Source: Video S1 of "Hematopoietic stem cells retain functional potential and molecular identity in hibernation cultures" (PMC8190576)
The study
The authors sort single hematopoietic stem cells (HSCs; CD45+EPCR+CD48−CD150+Sca1high) from adult mouse bone marrow into individual wells, culture them outside the body with very few cytokines, and test their behaviour, function and gene expression.

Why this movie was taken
It follows sorted single HSCs over time in the minimal condition, 20 ng/mL interleukin-11 without stem cell factor (SCF) or thrombopoietin. Whether the medium contained serum is not stated for this movie, and the frames do not print the culture condition. The image is a single greyscale panel that appears to be transmitted light, with no fluorescent marker mentioned. Printed text gives date, time, well (G1 in the first and last frames) and focus position: 'Correct Focus' in the first frame, 'Below Focus' in the last, so focal plane can differ between frames. The clock runs from 2019-05-30 16:56:43 to 2019-06-05 15:51:59, about 143 h over 296 frames; frame spacing is not stated. No scale bar is visible in those two frames. Fibres and other objects in the well are not identified by the paper.

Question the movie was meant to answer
What happens to individual sorted cells during several days in this culture condition?

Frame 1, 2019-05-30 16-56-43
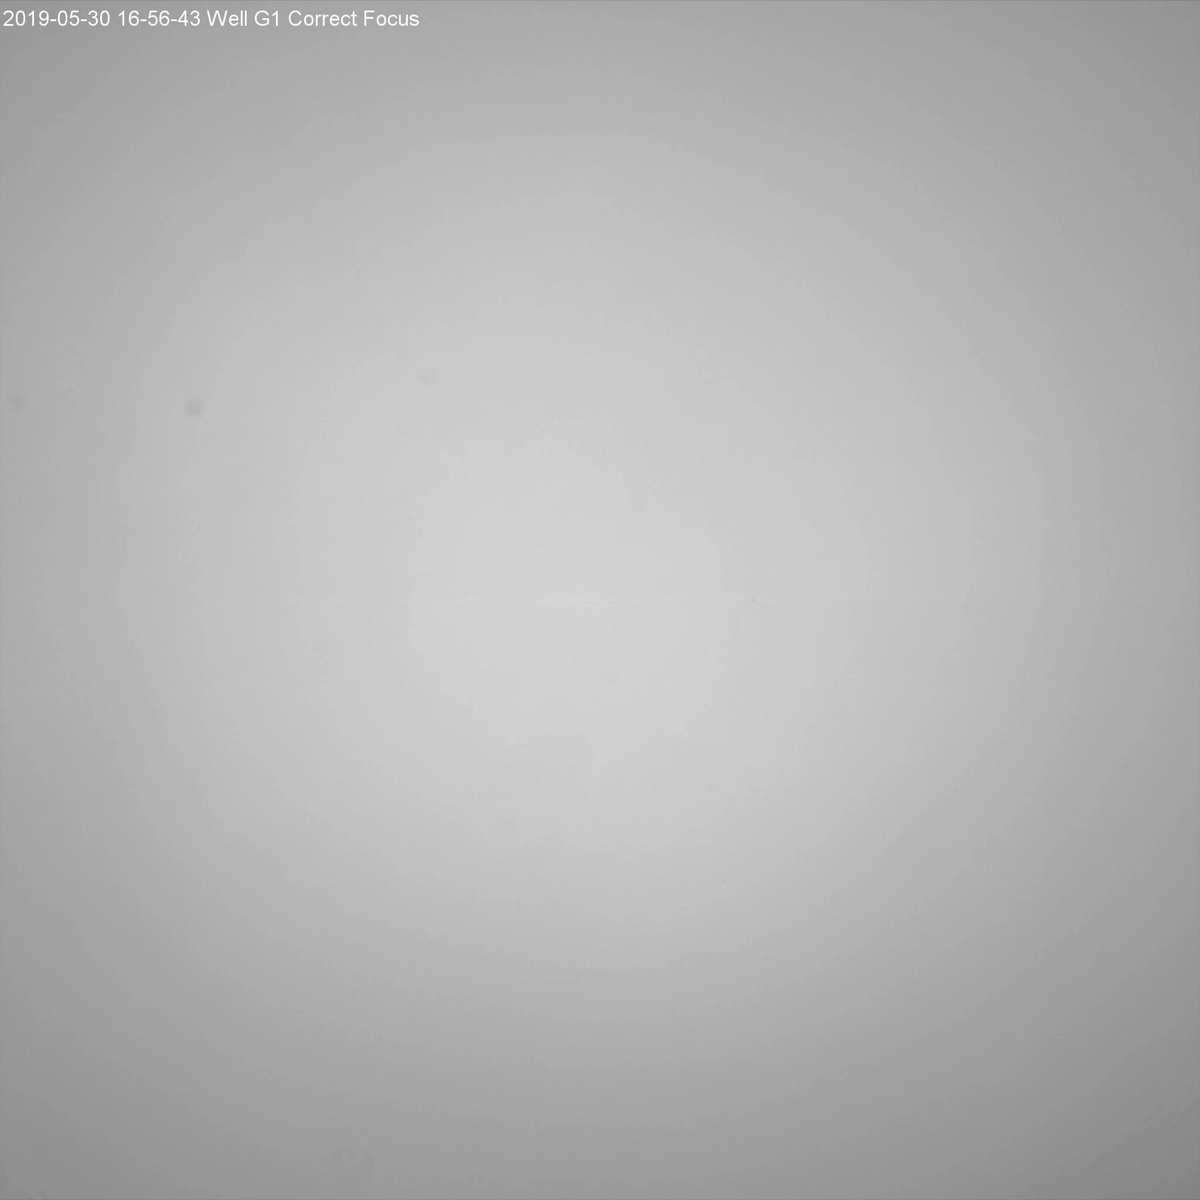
A hematopoietic stem cell (HSC) in adult mouse marrow is a small, round, mostly quiescent cell, and its survival and cell-cycle entry depend on signals from its niche. From other work, SCF acts through the receptor KIT and thrombopoietin through MPL, supporting survival through PI3K–AKT and JAK–STAT signalling, which helps keep pro-apoptotic BCL-2 family proteins in check. Interleukin-11 signals through IL-11Rα and gp130, mainly to STAT3, and is usually considered a supporting cytokine rather than a sufficient one.

This experiment strips the niche down to IL-11 alone and asks what a single sorted HSC does with it: die, persist undivided, or leave quiescence and divide. With one founder per well, any later cells can in principle be traced to it, and because a first division from quiescence typically takes a day or more in culture, six days leaves room for each outcome.

At the start, the HSC's state cannot be read. No cell with a sharp membrane outline is recognisable, and the few faint, blurred spots could be out-of-focus material or marks in the light path. A freshly sorted HSC, only several micrometres wide and nearly transparent, may still be settling or lie outside this focal plane, so this frame shows neither its presence nor its loss.

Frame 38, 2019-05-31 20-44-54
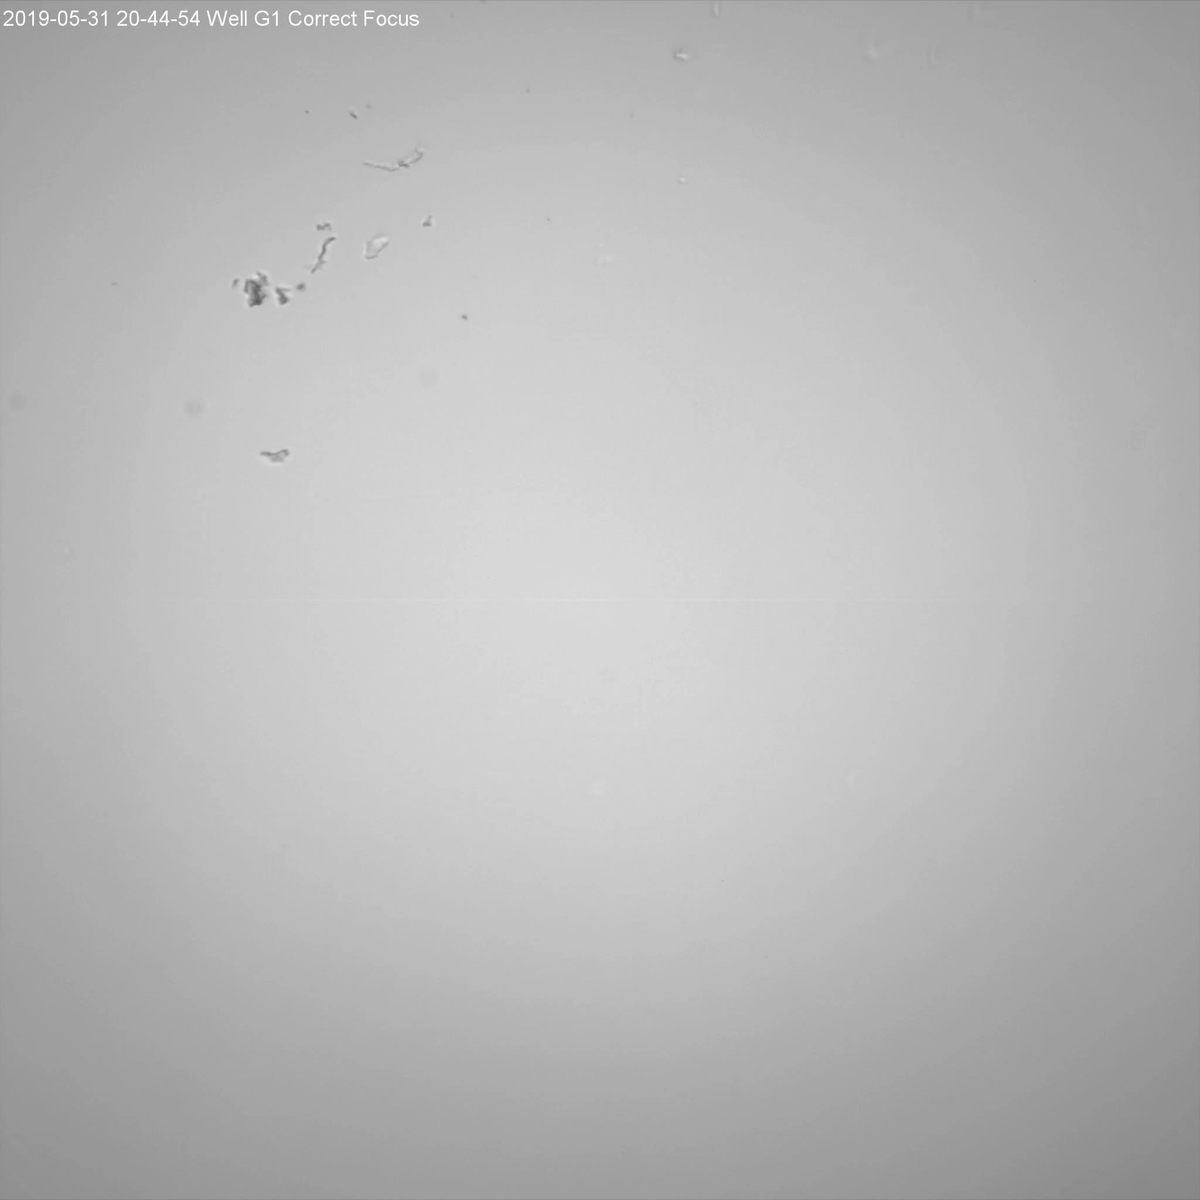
The HSC stays alive and undivided through these 28 h. A single pale, thin-rimmed body enters view about 2.5 h in and can be followed from one image to the next until now, always as one cell with no daughter beside it. It is round to slightly angular in the first hours, then becomes tapered, with pointed ends by clock 18:23 on 31 May. Such repeated shape change, while the debris around it keeps its form, marks a living cell remodelling its actin cortex. Its outline also looks about a tenth broader than at first, which could be early growth, although spreading would do the same.

The irregular clump is not a colony: it was already its present size when it came into view with the cell, far too early for one quiescent founder to have made it. It and the small fibres shift and turn between images without growing, so they are probably loose material moved by fluid, and the cell's displacement alone does not prove crawling. The faint blurred spots have stayed fixed, which favours marks in the light path.

The lack of division is expected. Even with SCF added to IL-11, similarly sorted HSCs rarely enter cycle before 24 h (PMC3672217), because a G0 cell must first build ribosomes and cyclin–CDK activity. This cell may be in that lag or still quiescent, perhaps kept alive by gp130–STAT3 signalling, and its shape does not tell which.

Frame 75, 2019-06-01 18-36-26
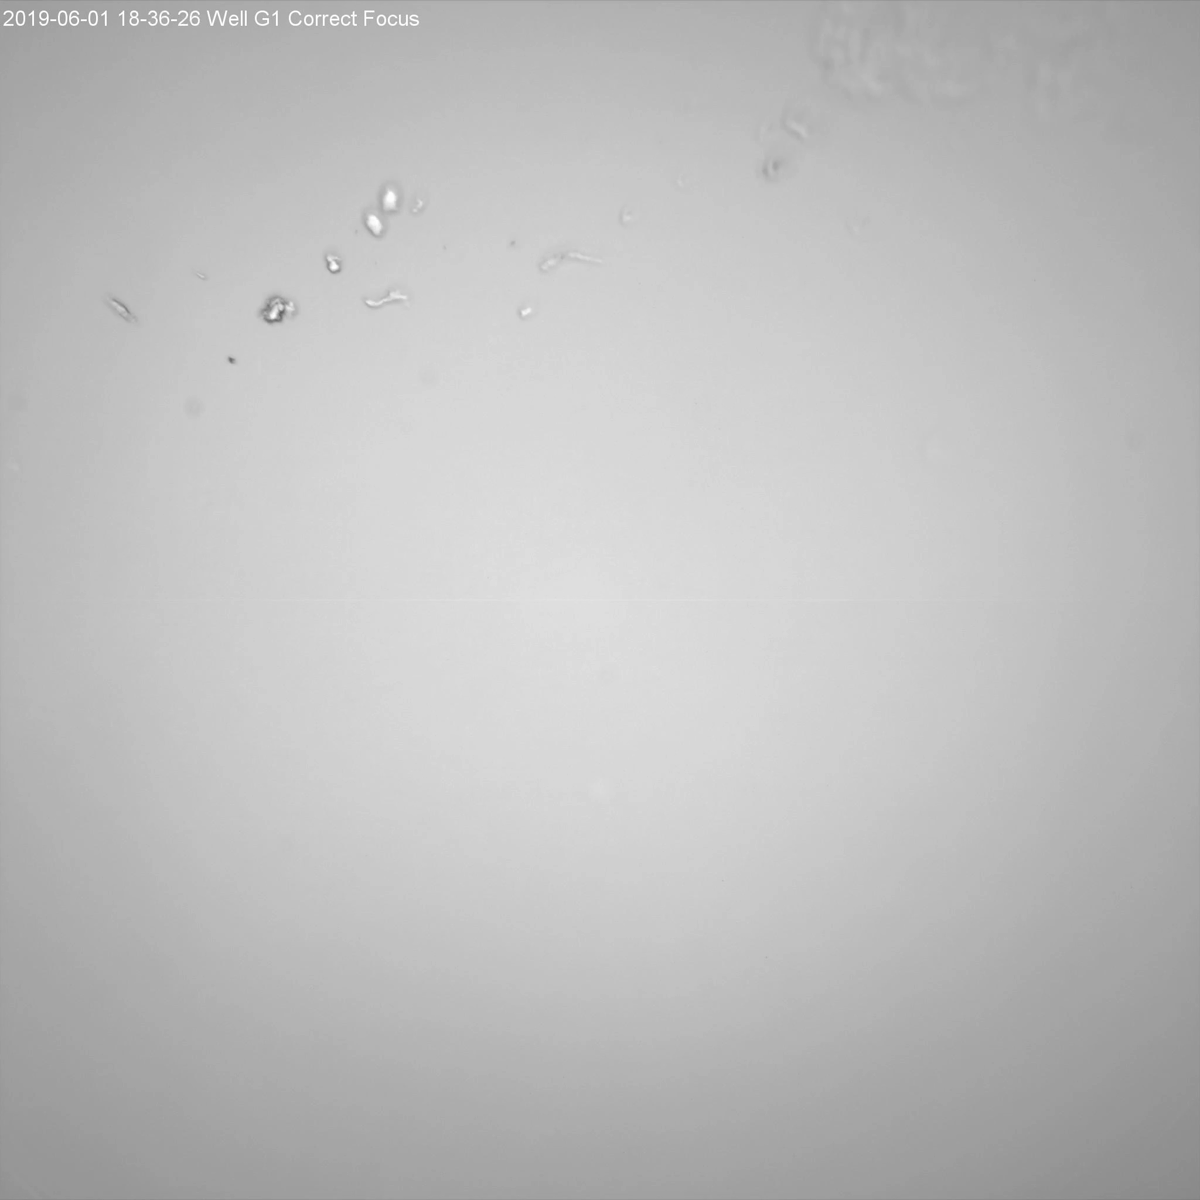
The HSC survived and divided about 42 h after imaging began. It stays a single cell whose outline changes from tapered to angular through clock 10:20 on 1 June and is rounder at 10:56. By 11:31 two smaller, equal, round bodies touch where it lay. Rounding followed by an equal pair is what mitosis and cytokinesis would leave, and no second cell had been near enough to drift in, although chromosome separation itself fell between images. The daughters part by 12:07 and meet again several times before 18:36.

The delay fits a quiescent cell leaving G0, building ribosomes and protein, then replicating its DNA, so the exit from G0 must have come many hours before the division. Forty-two hours is close to the average of about 40 h reported for similarly sorted HSCs given SCF as well as IL-11 (PMC3672217), so this cell was not obviously delayed. It is nevertheless an unusual outcome for IL-11 without SCF or thrombopoietin, where about 99% of HSCs were reported to stay undivided for a week (PMC8571517). The cell may have been primed before sorting, or serum factors may have added to gp130–STAT3 drive.

Equal daughter size does not show whether both remain stem cells. Their changing brightness reflects focus, since the debris changes with them.

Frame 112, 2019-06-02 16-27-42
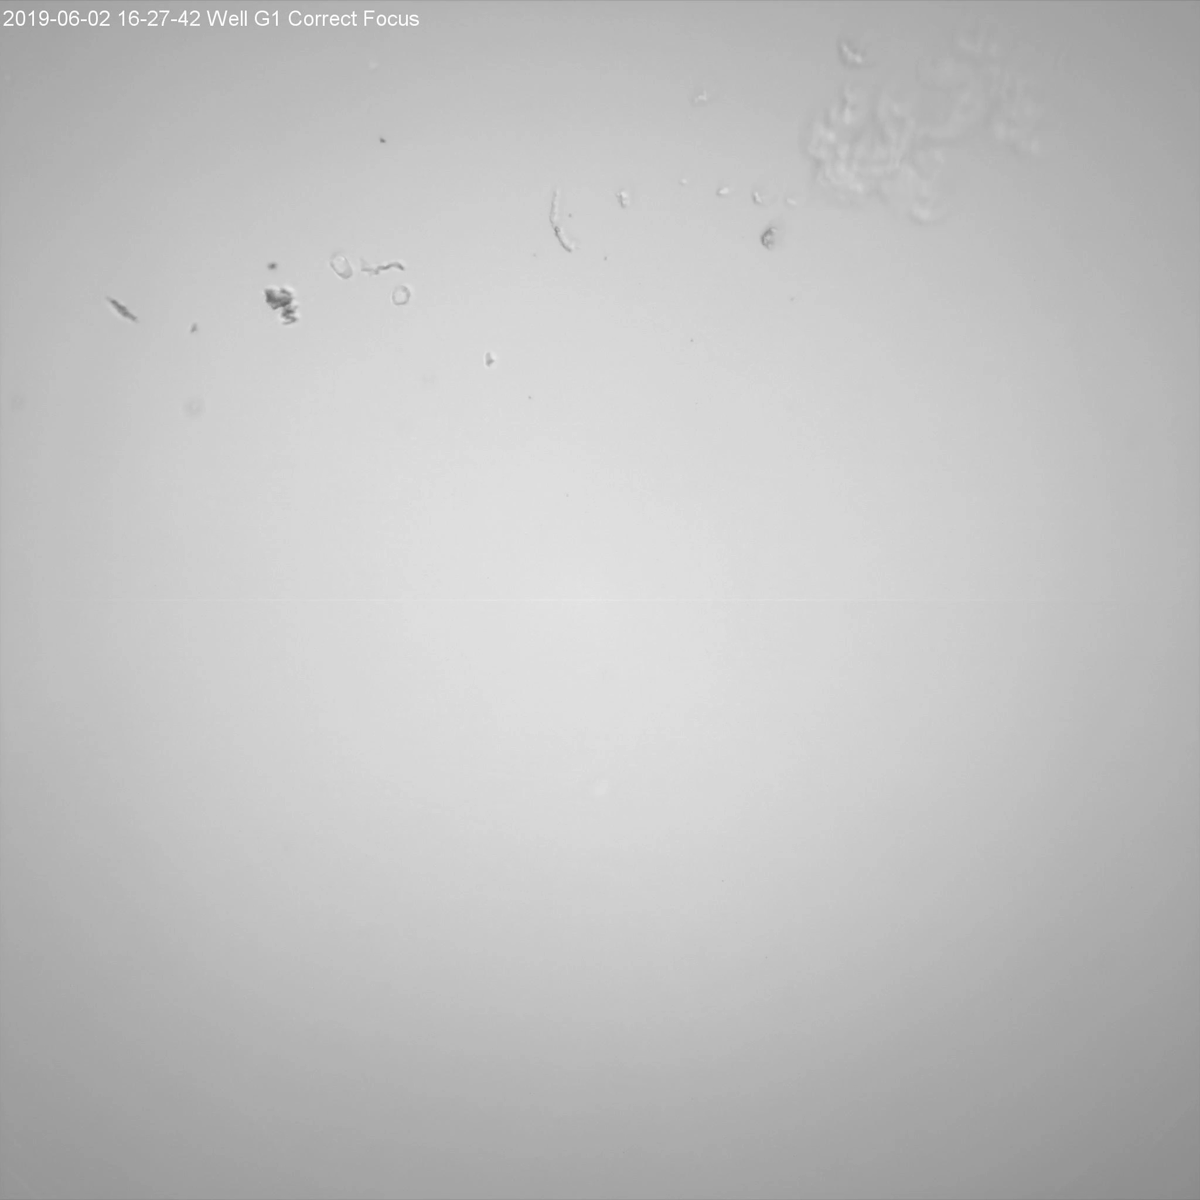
The two daughters survive the next 22 h without dividing again. Both can be followed as a pair throughout, and two closed outlines remain at the end, with no blebbing or break-up into fragments to suggest apoptosis. Their lost brightness is a focus change, since the fibres and clump altered with them.

The daughters also behave like living cells rather than particles. They part by clock 19:47 on 1 June, meet and part again repeatedly, and from about 21:30 alternate between rounded, angular and tapered outlines, while the neighbouring small compact body keeps its shape. This probably reflects actin–myosin remodelling of the cortex, as in polarised, crawling blood progenitors, and it repeats what the founder did before division. Their displacement alone proves little, because the debris also drifts.

About 29 h have passed since the pair was first seen. In richer cytokines a second division often comes within about a day, so IL-11 alone may be sustaining survival while growth through G1 runs slowly. One daughter now looks larger and more oval, which could be unequal growth, or just spreading or tilt.

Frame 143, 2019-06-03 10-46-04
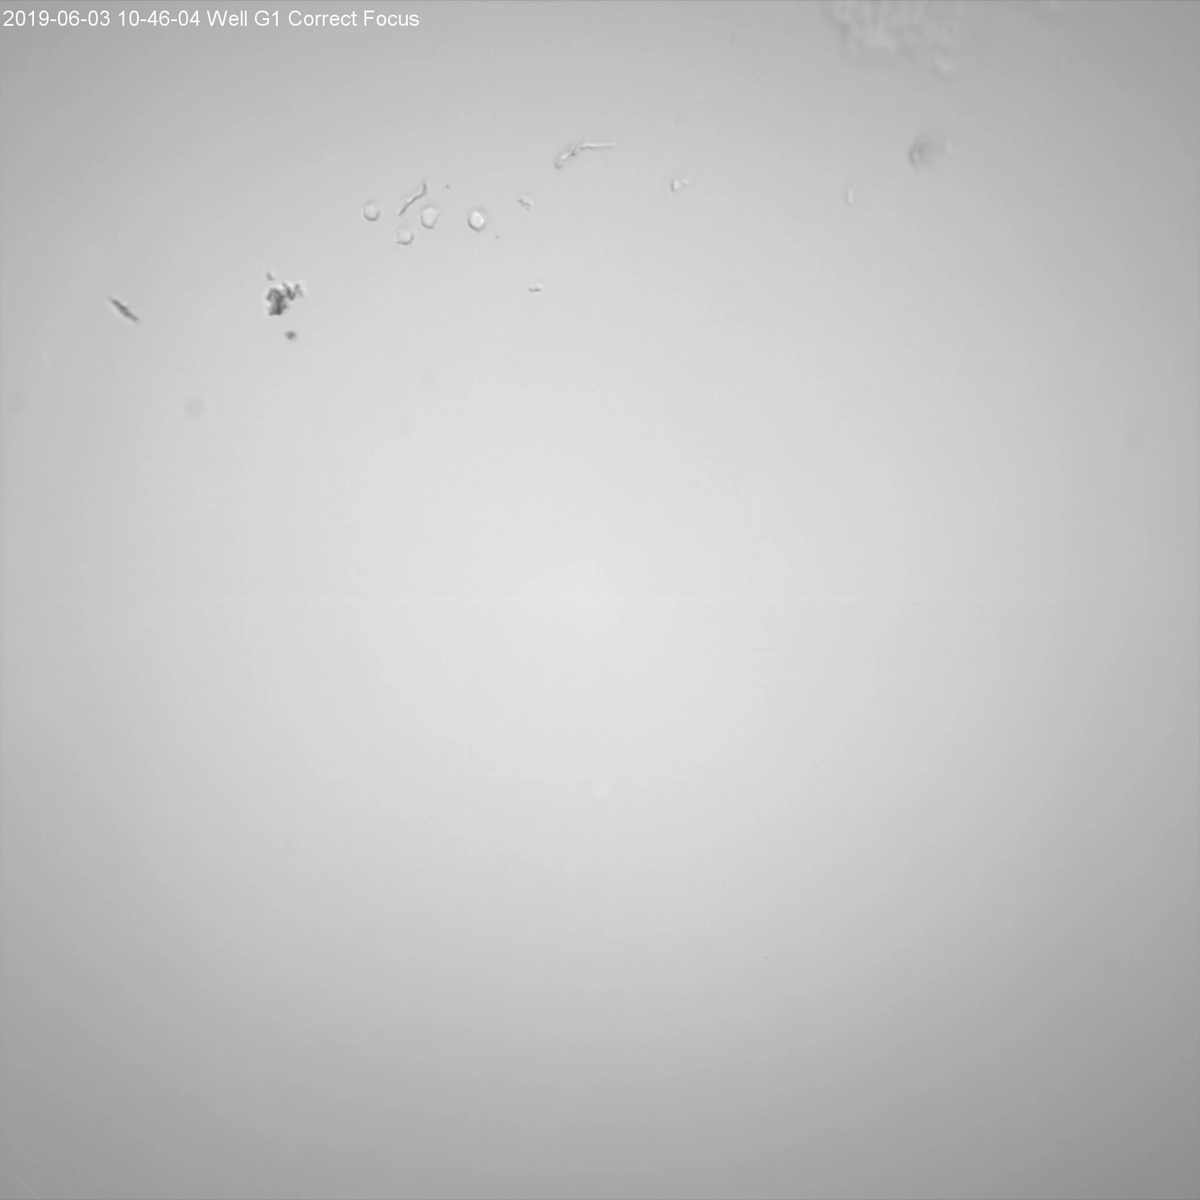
Both daughters have now divided, about 8 h apart, so the clone has gone from two cells to four. One daughter, angular at clock 22:57 on 2 June, becomes a smooth, enlarged sphere at 23:33, and by 00:08 on 3 June two small touching cells lie in its place. Its sister stays the largest of three cells, becomes a smooth sphere at 07:48, and is replaced by a touching pair by 08:24. The rounding is what a cell does as it retracts from its surroundings and stiffens its cortex for mitosis, although chromosome separation itself was not resolved. All four cells remain countable at 10:46, again compact or slightly angular.

These times put the daughters' cycles at about 36–37 h and 44–46 h. The pause noted earlier was therefore a slow cycle rather than an arrest, and this clone kept renewing its growth and DNA replication in the stated IL-11 medium, perhaps through gp130–STAT3. The offset probably reflects sisters passing the G1 restriction point at different times. It could come from unequal inheritance or from chance, and does not by itself show different fates. No cell visibly fragments, so there is no sign of death.

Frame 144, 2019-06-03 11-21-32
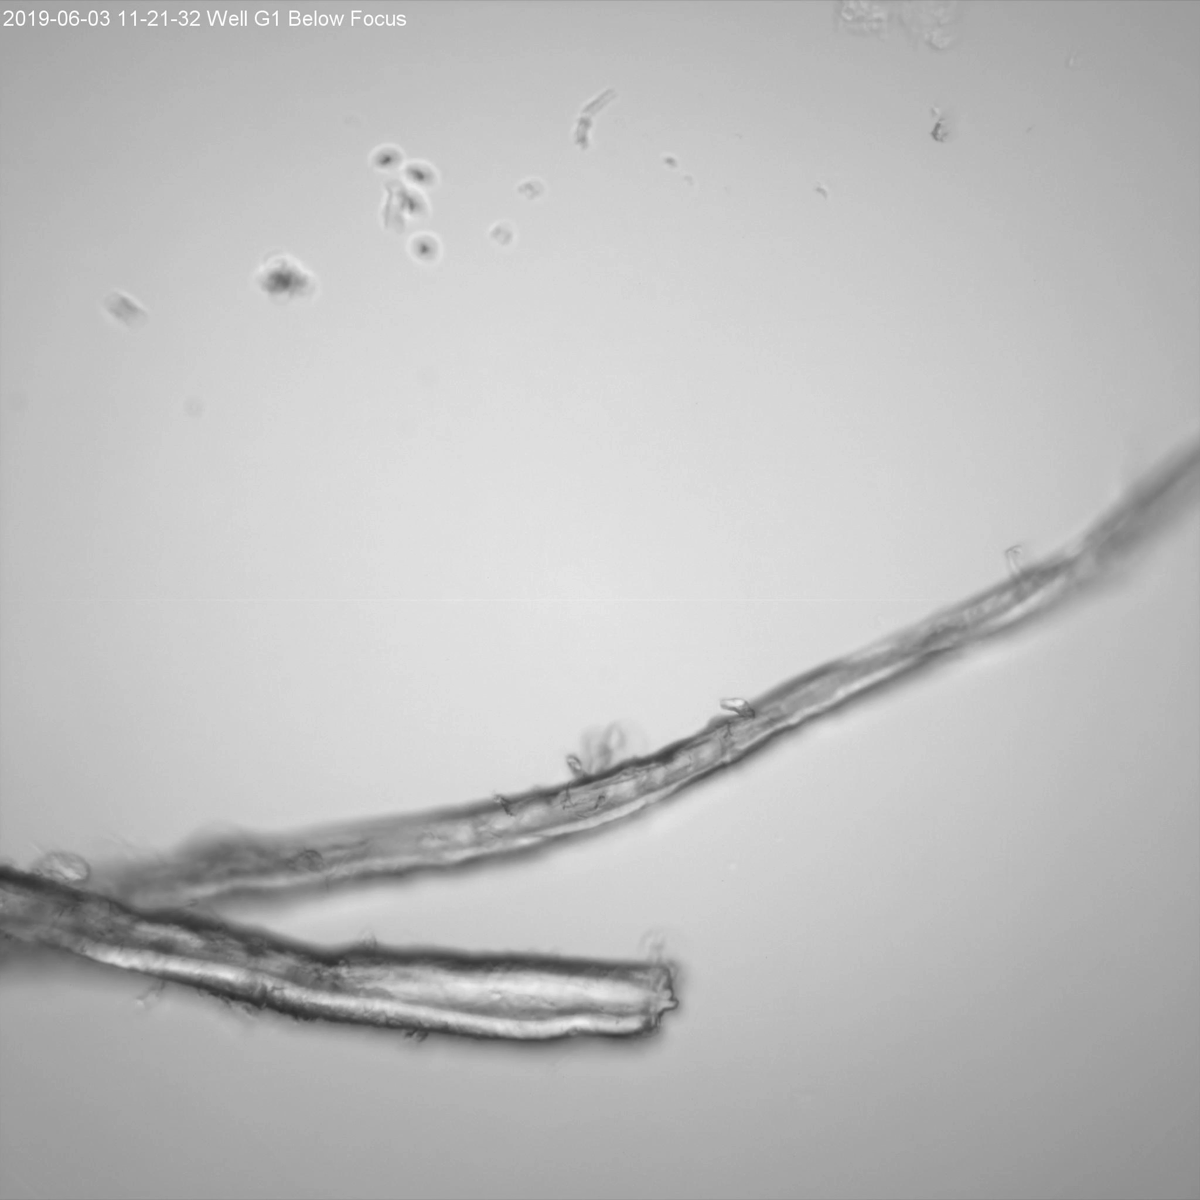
The clone still holds four cells, with no division or death evident over these 35 min. Three rounded, dark-centred cells lie around the small fibre, and the fourth overlaps it. Their dark centres and bright rims come from imaging below focus, so they do not indicate condensed nuclei or dying cells. Two paler bodies nearby are more likely the small particles seen before than new daughters, since cells with cycles of a day and a half or more would hardly divide again so soon.

The huge branched-looking strands are not a product of the clone: they are about three cell diameters wide, cross the field, and appear far too fast for four cells to have grown or secreted them. They are probably textile or paper fibres. They are sharp while the cells are out of focus, so they lie at another height and may not even touch the cells' medium. Their arrival did not scatter the clone: the cells, clump and small debris stayed in the same neighbourhood and rearranged no more than between earlier images. The sisters are packed close and look alike at this focus, however, so individual identities are no longer secure. Whether the fibres affect the cells cannot be told yet.

